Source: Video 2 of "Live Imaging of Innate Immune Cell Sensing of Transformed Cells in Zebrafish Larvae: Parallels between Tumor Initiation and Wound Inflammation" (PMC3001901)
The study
The authors express oncogenes in small groups of skin cells in living zebrafish larvae and film innate immune cells around them, comparing oncogene-expressing cells with control cells and with wounds.

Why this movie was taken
Most of the study uses oncogenic RAS; this movie examines a second oncogene, v-Src. Both panels show skin of anaesthetised Tg(LysC:DsRed) larvae, whose LysC-positive leukocytes (largely neutrophils) are red. Embryos were injected at the one-cell stage with a Tol2 UAS plasmid, a Gal4FF plasmid and Tol2 RNA, giving scattered clones of green cells. Left panel (A): control, green cells express membrane-targeted GAP43-GFP only. Right panel (B): green cells express GAP43-GFP together with v-Src. Larvae with similar green clones were selected at 3 days post-fertilization. Confocal imaging, 63x lens, 1 frame per min; printed clock 0 to 80 min. The scale bar is unlabelled; the matching figure gives 24 µm, probably the same here.

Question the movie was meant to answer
How do LysC:DsRed leukocytes behave over time around v-Src-expressing skin cells, compared with around control GFP-expressing cells?

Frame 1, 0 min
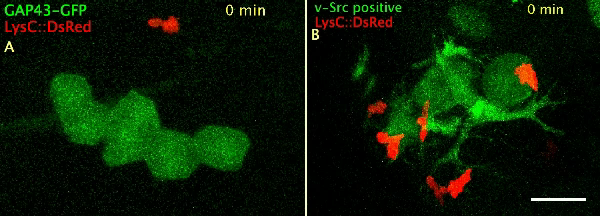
Larval zebrafish skin is a thin sheet of tightly joined keratinocytes, patrolled by neutrophils that crawl through the tissue and normally gather where damage or infection releases attractants such as hydrogen peroxide or chemokines. The experiment asks whether a few oncogene-bearing cells can draw these leukocytes without a wound. v-Src is a constitutively active tyrosine kinase; in early zebrafish epithelium it alters adherens junctions and makes cells extrude from the sheet (PMC6224566).

The control clone looks like intact epithelium: its GAP43-GFP cells are polygonal, smooth-edged and fitted together, and the only LysC:DsRed leukocyte in view lies nearly 30 µm away. The v-Src clone is far less orderly. One cell is round, while others extend long, branching processes with bright GFP patches, probably folded or ruffled membrane. That is consistent with weakened junctions and active protrusion, although mosaic labelling may also have caught different cell types or layers in the two larvae. About half a dozen leukocytes already sit around it: one overlaps the rounded cell, an elongated one lies within the clone, and others lie along its margin and near a process tip. In this view, overlap cannot distinguish contact from engulfment.

Any recruitment therefore probably preceded filming. Whether these leukocytes stay, probe or pass through requires the coming frames, and this is one larva per condition.

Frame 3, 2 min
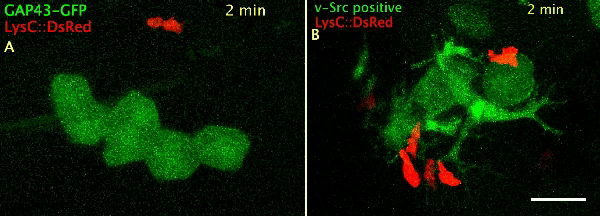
The leukocytes around the v-Src clone are crawling actively, most of them staying close to it. The one on the rounded cell slid about 10 µm around its upper edge in the first minute, then slowed, changing outline and reaching beyond the cell's border. That favours surface contact over engulfment at this moment, and the rounded cell stays intact.

At the opposite margin, the leukocyte within the clone pulled in its long extension, then stretched again as it moved toward the edge. A neighbour apparently moved outward and elongated, while the pair near the process tip edged closer, leaving four gathered there. Such rapid reshaping fits actin-driven amoeboid crawling, probably in response to local cues from the clone, from other leukocytes or both. Another at the side dims and shifts outward, perhaps leaving the focal plane.

The control leukocyte changes shape slightly but does not approach its clone, whose cells remain unchanged. Two minutes show contact and motility, not yet recruitment.

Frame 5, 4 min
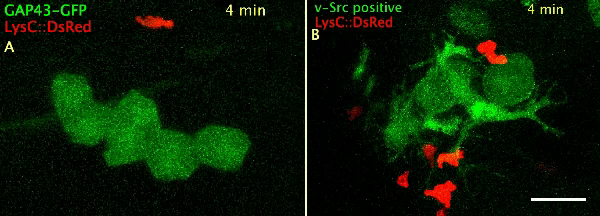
The leukocytes around the v-Src clone exchange positions rather than settling. Two press inward at the lower margin, and one of them spreads and bends against a v-Src cell's process by 4 min. Meanwhile the leukocyte that had lain within the clone withdraws, and its neighbour apparently crawls away. These two overlap at 3 min, so their identities afterward are uncertain, but displacements of roughly 15–20 µm in 2 min fit fast amoeboid crawling. Another LysC:DsRed-positive body appears farther out, perhaps an arriving leukocyte or part of one already present. Opposite movements so close together argue against a simple, uniform inward pull; local contact cues or competing signals probably contribute.

The leukocyte on the rounded cell throws out a looped protrusion, then shifts mostly off it, keeping one end in contact. The rounded cell remains whole, strengthening the case for surface probing over engulfment here.

The control leukocyte elongates and moves about 5 µm alongside its unchanged clone without approaching: it is motile, but not engaged.

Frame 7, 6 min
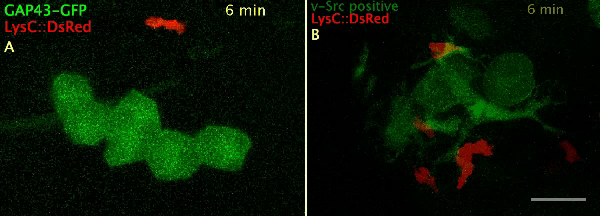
The leukocytes are moving between v-Src cells and, in this interval, mostly inward. The one that probed the rounded cell reaches across to the neighbouring cell's ruffled process by 5 min, then lets go and lies over it by 6 min, about 20 µm in 2 min. It leaves the rounded cell whole, so that encounter was surface contact, not engulfment.

At the lower margin, one leukocyte crawls about 10 µm inward to a GFP-rich patch. Another extends to meet the cell already at the process, forming one continuous DsRed shape, probably two touching leukocytes; identities in this cluster are uncertain. A further leukocyte enters from outside and covers roughly 15 µm toward the clone in a minute, the first fairly clear approach. This suggests an attractant, though one track could be chance patrol.

The whole v-Src display dims at 6 min, labels included, so weaker GFP is not cell loss.

The control leukocyte moves back about 5 µm to where it was at 2 min, so it shuttles in place beside its unchanged clone rather than travelling.

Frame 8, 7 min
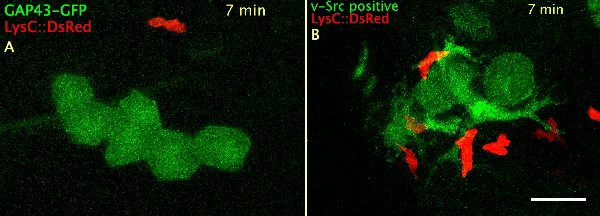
The v-Src clone is still drawing leukocytes in, and those already there keep making and breaking contacts. The leukocyte outside the branching process advances about 10–12 µm in this minute and spreads over the process's fine tips, while another DsRed-positive cell appears farther out on the same side. A second inward approach strengthens the case for a local attractant, though a few tracks still cannot exclude chance patrol.

The continuous DsRed shape at the lower margin splits into a long cell against the v-Src process and a lobed cell beside it, supporting two touching leukocytes rather than one. Nearby, another leukocyte moves nearly 10 µm inward, narrow end leading, probably an actin-driven front. The leukocyte on the ruffled process stretches along the neighbouring cell's border, as if surface-probing; the rounded cell remains whole.

GFP and DsRed brighten together with the labels, confirming a display change. The control leukocyte barely moves and its clone is unchanged.

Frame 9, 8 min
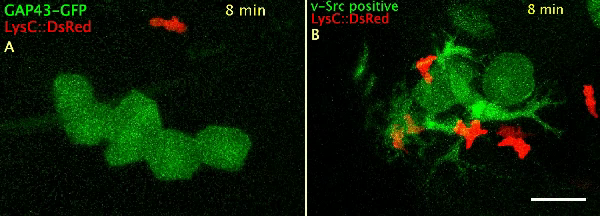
The leukocytes beside the v-Src clone keep trading one contact for another. The long one at the lower margin pulls in its rear by more than 10 µm and becomes a star, pressing two short arms against the GFP-rich processes. This probably reflects actomyosin contraction behind and several competing actin-driven protrusions in front, a cell probing its target rather than migrating past.

Its lobed neighbour shifts nearly 10 µm away and now partly overlaps a dimmer leukocyte, probably the one that had spread over the branching process's tips, which are now bare. If so, it covered about 17 µm in a minute; its dimness suggests a slightly different depth. The leukocyte at the outer left margin also appears to have moved inward, joining the one already overlapping the clone. The upper leukocyte withdraws its tip from the ruffled process but stays at the cell border.

The v-Src cells remain whole, so contact is still transient and non-destructive here. The control leukocyte and clone barely change.

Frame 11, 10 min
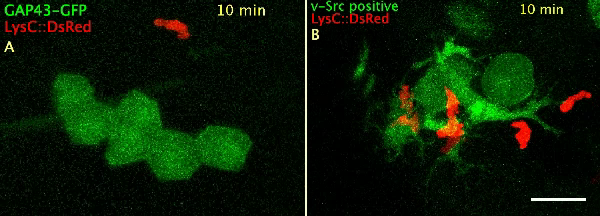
The leukocytes are converging on the lower part of the v-Src clone, and one more is arriving from outside. The upper leukocyte leaves the cell border and crosses the neighbouring v-Src cell, speeding up from about 7 to 11 µm per minute, until its trailing or leading end meets the former star-shaped cell. That cell has shifted about 8 µm along the GFP-rich process. The dimmer leukocyte runs roughly 25–30 µm in two minutes to the same spot, apparently slipping past at another depth, as its dimness suggested. Three cells gathering from two directions suggests a local attractant, perhaps including signals from the leukocytes themselves, though chance crossings remain possible.

The outermost leukocyte rounds up, then elongates toward the process tips, probably repolarizing its actin front. This third inward approach strengthens the case for attraction. The lobed cell curls an arm toward the process, while the left pair spreads along the margin.

The crossed v-Src cell and the rounded one stay whole. The control leukocyte drifts only about 2 µm beside its unchanged clone.

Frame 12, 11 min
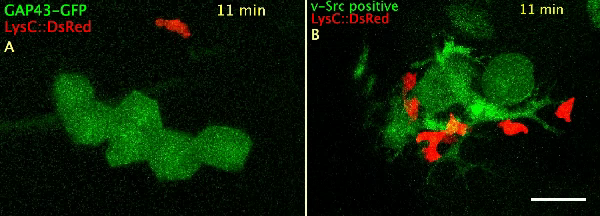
The leukocytes at the lower margin of the v-Src clone keep crawling while staying in touch with it. The one crossing the v-Src cell pulls its upper end down by about 12 µm and bunches at the GFP-rich process, while the cell it met apparently slides about 9 µm outward and spreads into a T. This could be one leukocyte displacing another, though their touching bodies make identities uncertain. The dimmer cell remains partly visible beneath them.

The crossed v-Src cell is whole. The dark gap below it already flanked the leukocyte at 10 min, so it is probably space between cells rather than material bitten away.

The lobed leukocyte swings its long axis parallel to the v-Src process and moves about 5 µm closer. The outermost shortens into a wedge about 6 µm nearer the tips, probably contracting its rear. The left pair compacts and moves along the margin, showing patrol as well as approach.

The control leukocyte and clone barely change.

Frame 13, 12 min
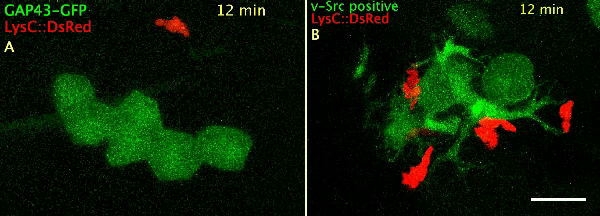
The cluster of leukocytes at the lower margin of the v-Src clone breaks up within a minute, so this contact was a brief visit rather than a stable attachment. The T-shaped cell moves about 12 µm outward, broad end leading and a narrow tail pointing back at the clone, as expected of an actin-driven front with a contracting rear. The cell on the GFP-rich process probably went the other way, about 15 µm, to meet the lobed leukocyte; together they press a broad, branched DsRed shape against the bright v-Src membrane. The dim body probably slid a similar distance inward along the margin, though identities are uncertain.

The v-Src process they uncovered is continuous, and the dark gap persists without them, which supports its being a space rather than a bite. The left pair draws together, and the outermost leukocyte narrows near the process tips. One leukocyte leaving while others re-engage suggests attraction without lasting capture.

The control leukocyte and clone barely change.

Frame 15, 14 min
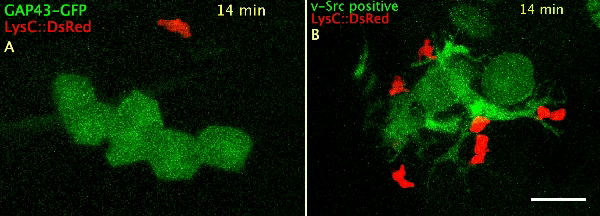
The leukocytes around the v-Src clone spread out from their clusters, and each follows its own path while most stay at the clone's edge. The branched DsRed shape splits into two cells, confirming a touching pair. At 13 min the inner one pushes a finger over the GFP-rich membrane, then withdraws it by 14 min, leaving the v-Src membrane continuous. Its partner backs off about 5 µm. This again looks like surface probing, not engulfment.

The outermost leukocyte finally engages: it extends an arm at 13 min, and its front advances about 10 µm to the process's fork. Its pinched waist probably reflects a cell body following its actin front, though two cells are possible. The left pair separates, one cell running roughly 10 µm to the ruffled process, the other easing outward.

The departing leukocyte retracts its tail, slows and reshapes nearby, so departure may be temporary. The dim one slides across a v-Src cell and fades, probably leaving the focal plane.

The control leukocyte and clone barely change.

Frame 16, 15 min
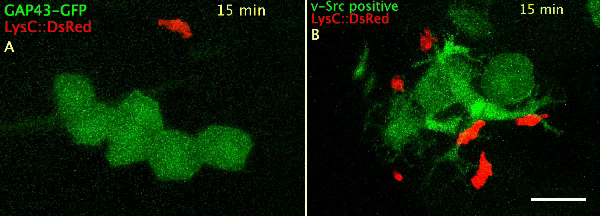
The leukocytes at the v-Src clone now behave in opposite ways side by side: one commits to the process while another leaves. The outermost cell runs about 9 µm inward along the underside of the branching process, and its pinched two-lobed shape becomes a broad body trailing a thin tail. That favours one cell squeezing its contents forward behind an actin-rich front, rather than two cells.

The inner leukocyte slides off the brightest GFP patch and stretches toward the neighbouring v-Src processes, leaving the membrane beneath intact. Its former partner moves roughly 10 µm outward, broad end leading and tapered rear facing the clone. Contact with a v-Src cell, or with another leukocyte, therefore does not hold it there.

The earlier departing leukocyte shrinks to a small spot, probably because most of it has left the focal plane. The left pair becomes dimmer, one rounding up and the other shifting about 4 µm along the ruffled process.

The rounded v-Src cell stays whole, and the control leukocyte and clone barely change.

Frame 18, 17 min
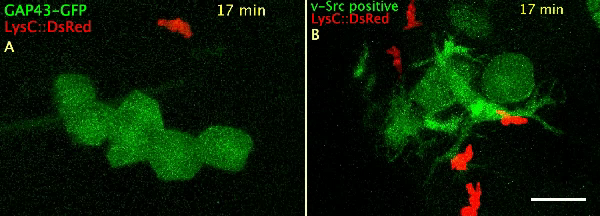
Most leukocytes are now leaving the v-Src clone, so this is a phase of dispersal rather than gathering. The inner one withdraws from the GFP-rich process at about 6 µm per minute, following the thin v-Src processes outward, with its broad end leading and a narrow tail pointing back. Its former partner keeps ahead of it at a similar or faster pace and reaches the edge of the view, a forked rear facing the clone. On the opposite side, the upper leukocyte runs about 10 µm away from the ruffled process, then slows at the edge of view; its companion stretches after it. The small leftover spot disappears, probably out of focus.

One cell still engages: it slides about 6 µm inward along the branching process, then nearly stops and lays a thin arm over the bright membrane, probably an actin-rich probe.

Such departures suggest a weak or fluctuating attractant, or desensitized receptors, though random patrol also fits. The exposed v-Src membrane and the rounded cell remain intact. The control leukocyte and clone barely change.

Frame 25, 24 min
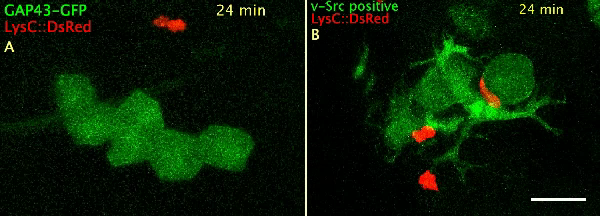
The two leukocytes that were leaving the lower margin turn back, so the departure phase at 17 min was at least partly a short excursion. The nearer one stretches outward, splits into a V by 19 min, then reverses with its tail trailing. It covers nearly 20 µm in three minutes to reach a GFP-rich patch, where it slows and stays to 24 min. Its paired lobes probably reflect competing actin fronts, with the clone-facing one winning. Its partner, never fully out of view, returns from the edge at about 6–7 µm per minute. Two reversals fit a local attractant, but crawling neutrophils also turn at random, and neither upper leukocyte comes back: one leaves at the edge and the other fades.

The leukocyte on the branching process pushes across it at 20 min and lies over the rounded cell by 21. It then draws back to that cell's border, pauses, and by 24 stretches into a crescent along it, probably squeezing into the gap between the two v-Src cells. The rounded cell stays whole, so this remains surface probing. The fine v-Src tips beside it flicker in brightness but persist.

The control leukocyte drifts about 3 µm beside its unchanged clone.

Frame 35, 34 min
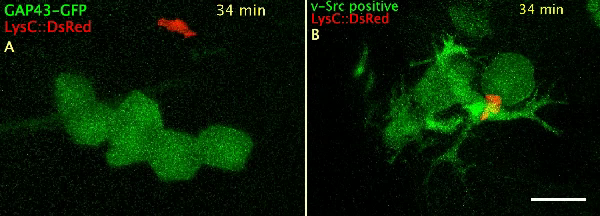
The v-Src clone loses most of its leukocyte company in this interval, leaving one cell in persistent contact. The leukocyte that had paused at the lower GFP-rich patch slides about 14 µm outward along the margin by 26 min and is gone at 27. Its partner bends an arm toward the clone at 27 min, but shrinks to a speck by 29 and disappears, probably by changing depth rather than dying. Any attraction therefore looks intermittent or local, and patrol remains possible. Another leukocyte shows briefly at the far edge of the view beyond the ruffled process at 33 min.

The remaining cell keeps its crescent along the rounded cell until 27 min, then slides roughly 8 µm along that cell's base by 29. It curls back over the rounded cell's edge at 30–31, then sends a thin arm up the cell border at 32. By 34 min it lies over the bright process. Such reversals suggest competing actin fronts probing v-Src membrane. GFP and DsRed overlap there, but both v-Src cells remain whole, so overlap alone does not show uptake.

The control leukocyte shifts only about 3–4 µm, still apart from its unchanged clone.

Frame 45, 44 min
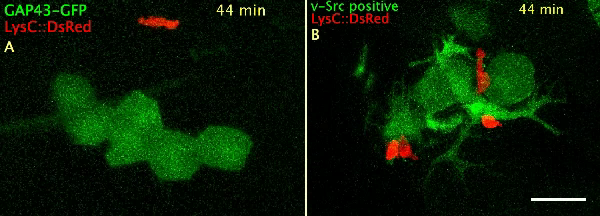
The v-Src clone is regaining leukocytes, so the emptying at 34 min was a lull. One that had hovered at the edge of view enters beyond the ruffled process by 37 min, then advances unevenly, at about 1–6 µm per minute. It bunches up by 42, then stretches its front about 17 µm by 44 into the gap beside the rounded cell, probably squeezing between loosened neighbours. Another crawls in from outside the lower margin, turns, and covers about 10 µm by 44 to join a third, intermittently visible cell at the margin. That turn suggests leukocyte-to-leukocyte signalling, or a local v-Src cue. Arrivals from two sides are consistent with recurring attraction, though returning patrollers remain possible.

The resident cell spreads along the bright process, then slides about 6 µm off by 41 and compacts against its edge. The uncovered membrane is continuous, so the earlier overlap was surface contact, not evident uptake.

The control leukocyte drifts about 11 µm past its unchanged clone, then partly reverses: it is motile, but not drawn in.

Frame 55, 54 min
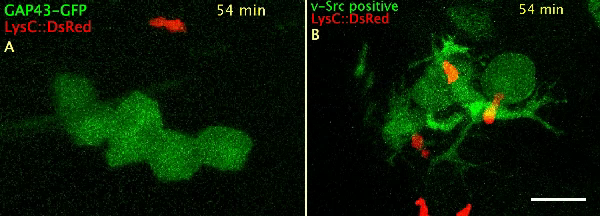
The v-Src clone now hosts leukocytes with different behaviours: one travels through it, another leaves, and the resident re-engages. The gap cell first reaches an arm over the rounded cell at 45 min, then switches sides: it spreads over the neighbouring v-Src cell at 46 and stretches into a thin bridge by 47, then covers about 15 µm in two minutes. By 54 it has probably doubled back to the ruffled process, though it merges at 49 with another leukocyte emerging nearby, which makes identities uncertain. That second cell, probably one of the lower-margin pair after a depth change, slides about 14 µm back out from 51 to 54.

Its companion crosses the thin v-Src branches without stopping and leaves in uneven steps of about 6–13 µm per minute, slowing as it nears the edge of the view, where a new leukocyte arrives well away from it. Contact evidently does not compel retention; weak or local cues probably compete with patrol.

The resident extends outward, rounds up by 49, then climbs onto the GFP-rich process and sends an arm toward the rounded cell. The overlap suggests renewed probing, but not uptake, since the v-Src cells remain whole. The control leukocyte drifts back and forth without approaching its unchanged clone.

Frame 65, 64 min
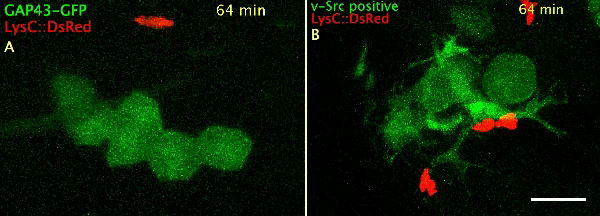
One leukocyte now makes a circuit of the rounded v-Src cell, the clearest single-cell surface patrol so far. From the ruffled process it enters the gap by 57 min, travelling about 14 µm in the last minute, and meets the resident. It lies wholly over the rounded cell at 59, reaches its far border by 60, slides down that border at 61, then doubles back beneath it at roughly 7–9 µm per minute. The rounded cell stays whole, which again favours crawling over its surface rather than engulfment. Turning back at the border suggests local contact cues, though random turning is possible.

The resident extends an arm over the rounded cell at 56, retracts it as the traveller arrives, then compacts and slips to the underside of the bright process, where the two probably meet again at 64. Leukocyte contact may have prompted the retraction.

At the lower margin, one leukocyte retreats about 10 µm per minute at most; another, or the same one, returns about 13 µm from 61 to 64. A newcomer appears on the opposite side.

The control leukocyte drifts about 6 µm without approaching its unchanged clone.

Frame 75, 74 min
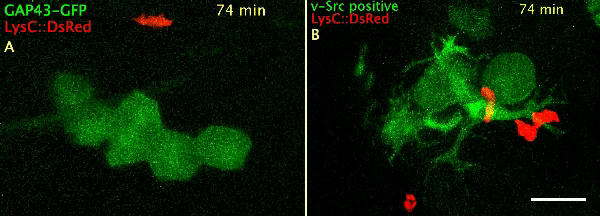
The leukocytes at the v-Src clone regroup on the bright process, and one then squeezes across it. At 66 min the touching pair is a single compact DsRed shape. Meanwhile the lower-margin leukocyte follows a thin v-Src branch inward at about 5–8 µm per minute and reaches them by 68, when all three touch in one chain. By 69 a small rounded cell remains on the process and an elongated one lies outside, probably the pair's other member after an excursion of about 18 µm, though the mingling makes identities uncertain. By 72 all three line up along the process, so engagement again follows departure, consistent with a local attractant or signals between leukocytes.

The rounded leukocyte, nearly still from 69 to 72, climbs onto the process at 73 and stretches into a 16 µm band across it by 74, reaching the rounded v-Src cell's border, probably threading a loosened junction. The other two shift together toward the branching tips. The v-Src cells stay whole, so the overlap does not show uptake.

Two outer leukocytes pass or fade without engaging, and another appears beyond the lower margin. The control leukocyte and clone barely change.

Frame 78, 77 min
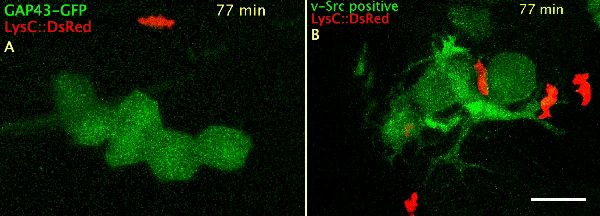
The leukocyte that was crossing the bright process completes its passage, and its route supports the earlier idea that it was squeezing between loosened v-Src cells. At 75 min it forks, one arm over the rounded cell and the other into the gap beside it. By 76 the first arm is gone and the whole body lies along that gap, about 10 µm from its 74 min position, then nearly stops. Competing actin fronts probably resolved in favour of the gap. The bright process it uncovered is continuous and the rounded cell stays whole, again favouring surface probing over uptake.

The pair at the branching tips splits. One leaves at about 9–10 µm per minute, pinches into two lobes, then gathers into one body. Its partner instead wraps a fine tip at 76 and climbs roughly 10 µm across the branches, leaving that tip intact: similar surroundings, opposite choices.

Faint DsRed appears over another v-Src cell at 77, probably a leukocyte at another depth. The lower-margin cell does not approach, and the control leukocyte and clone barely change.

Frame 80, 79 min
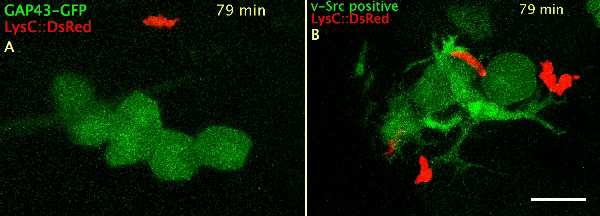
The leukocytes are engaging the v-Src clone again, approaching from two sides as another crawls out from over its far edge. The one outside the branching tips reverses: it reaches toward the clone at 78 min, then covers about 7 µm and meets its partner by 79, a thin tail left outward. The partner slides off the tips, leaving them intact, and moves up beside the rounded cell. The lower-margin leukocyte, which was holding back at 77 min, now advances about 6 and then 10 µm to a thin v-Src branch.

The gap cell stretches into a smooth arc toward the ruffled process, its front fast in the first minute and slower in the second, as expected of a cell squeezing between neighbours. The faint DsRed body elongates and crawls to its v-Src cell's edge, supporting a leukocyte at another depth rather than engulfed material.

The v-Src cells stay whole and the control leukocyte drifts under 2 µm. Across the movie, repeated visits and returns favour intermittent local attraction with surface probing, though this is one larva per condition.

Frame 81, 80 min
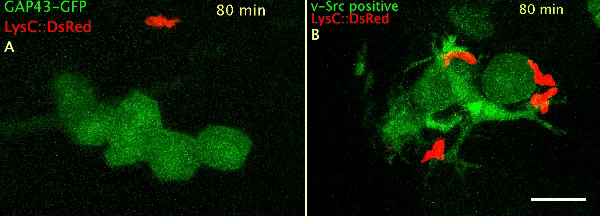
The leukocytes end the movie pressed against the v-Src clone, with three moving onto its cells in the last minute. The touching pair separates: one flattens along the rounded cell and sends a narrow arm up its border, while the other, probably the returning cell, covers about 12 µm to the branching process's fork and spreads short arms there, likely competing actin fronts. The lower-margin leukocyte advances another 10 µm or so, broadening between a thin branch and a GFP-rich patch. This convergence fits local attraction, though earlier departures show that it need not last.

The gap cell draws its rear about 7 µm out of the gap and hooks its front over the ruffled process, leaving the rounded cell whole. The faint DsRed body nearly vanishes, probably by changing depth.

The control leukocyte and clone barely change. Over 80 min, leukocytes repeatedly visit and probe v-Src cells without evident engulfment, whereas the control leukocyte never engages its clone; one larva per condition limits the comparison.

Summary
Leukocytes patrol larval skin by amoeboid crawling, with actin-driven fronts and contracting rears steered by local cues. The control GAP43-GFP clone stays a smooth, fitted epithelium for 80 min, and its one nearby leukocyte shuttles back and forth, always about 27–30 µm away. The v-Src clone is already disordered at 0 min, with one rounded cell, branching processes and ruffled membrane, probably reflecting loosened junctions and altered actin, although a different mix of labelled cell types could contribute. About six leukocytes are already there. They probe, swap places and converge on the lower margin by 10 min, often moving 5–15 µm per minute. Most disperse at about 14–17 min; some turn back by 24, but only one remains engaged at 34. Others return by 44. At 57–64 min one crawls around the rounded cell, at 74–76 another squeezes beside it, and at 80 four clear leukocytes touch or overlap the clone. The v-Src cells stay whole, with GFP area and brightness steady, and leukocytes that leave carry no evident GFP. Contact is therefore repeated surface probing without evident engulfment or killing, though small bites could be missed at one frame per minute.

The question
Leukocytes around v-Src cells are more numerous, faster and repeatedly in contact with the clone, whereas the control leukocyte never approaches its clone. The movie answers partly: the difference in behaviour is clear, its cause is not. DsRed occupies the clone and its first 5 µm about three times as often as the skin 10–20 µm away. Inward steps are common among cells arriving from beyond about 12 µm, but cells within about 6 µm move in and out almost equally. That pattern fits local attraction, but fourteen distant steps in a small field cannot prove it. Frames at 0, 8, 15, 54 and 80 min show the contrast; 6–10, 24, 44 and 78–80 min show approaches or returns, and 17 and 34 min show that contact is reversible. Initial recruitment preceded filming, patrol could explain some tracks, and cells left the focal plane. The study's separate eGFP-only transplant control agrees: leukocytes cross its view for about ten minutes of 90 and move on without gathering. Still, one larva per condition here cannot establish how general this is.

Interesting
1. Leukocytes near v-Src cells crawl at a median of about 4 µm per minute, against 0.7 for the control leukocyte. v-Src cells may stimulate motility as well as direct it, but leukocytes passing the eGFP-only transplant also crawl briskly, so this control cell may simply be a slow one. Test: track many larvae, separating speed from directional bias, with hydrogen peroxide or chemokine signalling blocked; Cxcr2 is a candidate, since it mediates neutrophil recruitment to RAS-transformed zebrafish epidermis (PMC4221567).

2. Leukocyte numbers at the clone fall by 34 min and recover by 44. Attractant pulses, receptor desensitization or leukocyte-to-leukocyte signals could produce this, as could chance or depth changes. At zebrafish wounds, neutrophil departure is better described as random redistribution than as repulsion (PMC3413999), so leaving need not require a signal. I have low confidence in a true cycle. Test: longer volumetric imaging with an attractant reporter and individually labelled leukocytes.

3. Leukocytes repeatedly visit GFP-rich processes and the rounded cell's borders, apparently using gaps between v-Src cells. Loosened junctions may open paths, or this membrane may display adhesive cues. Repeated visits are well supported; the mechanism is a guess. Test: image cadherin and leukocyte actin in three dimensions, then restore junctions or block leukocyte integrins.

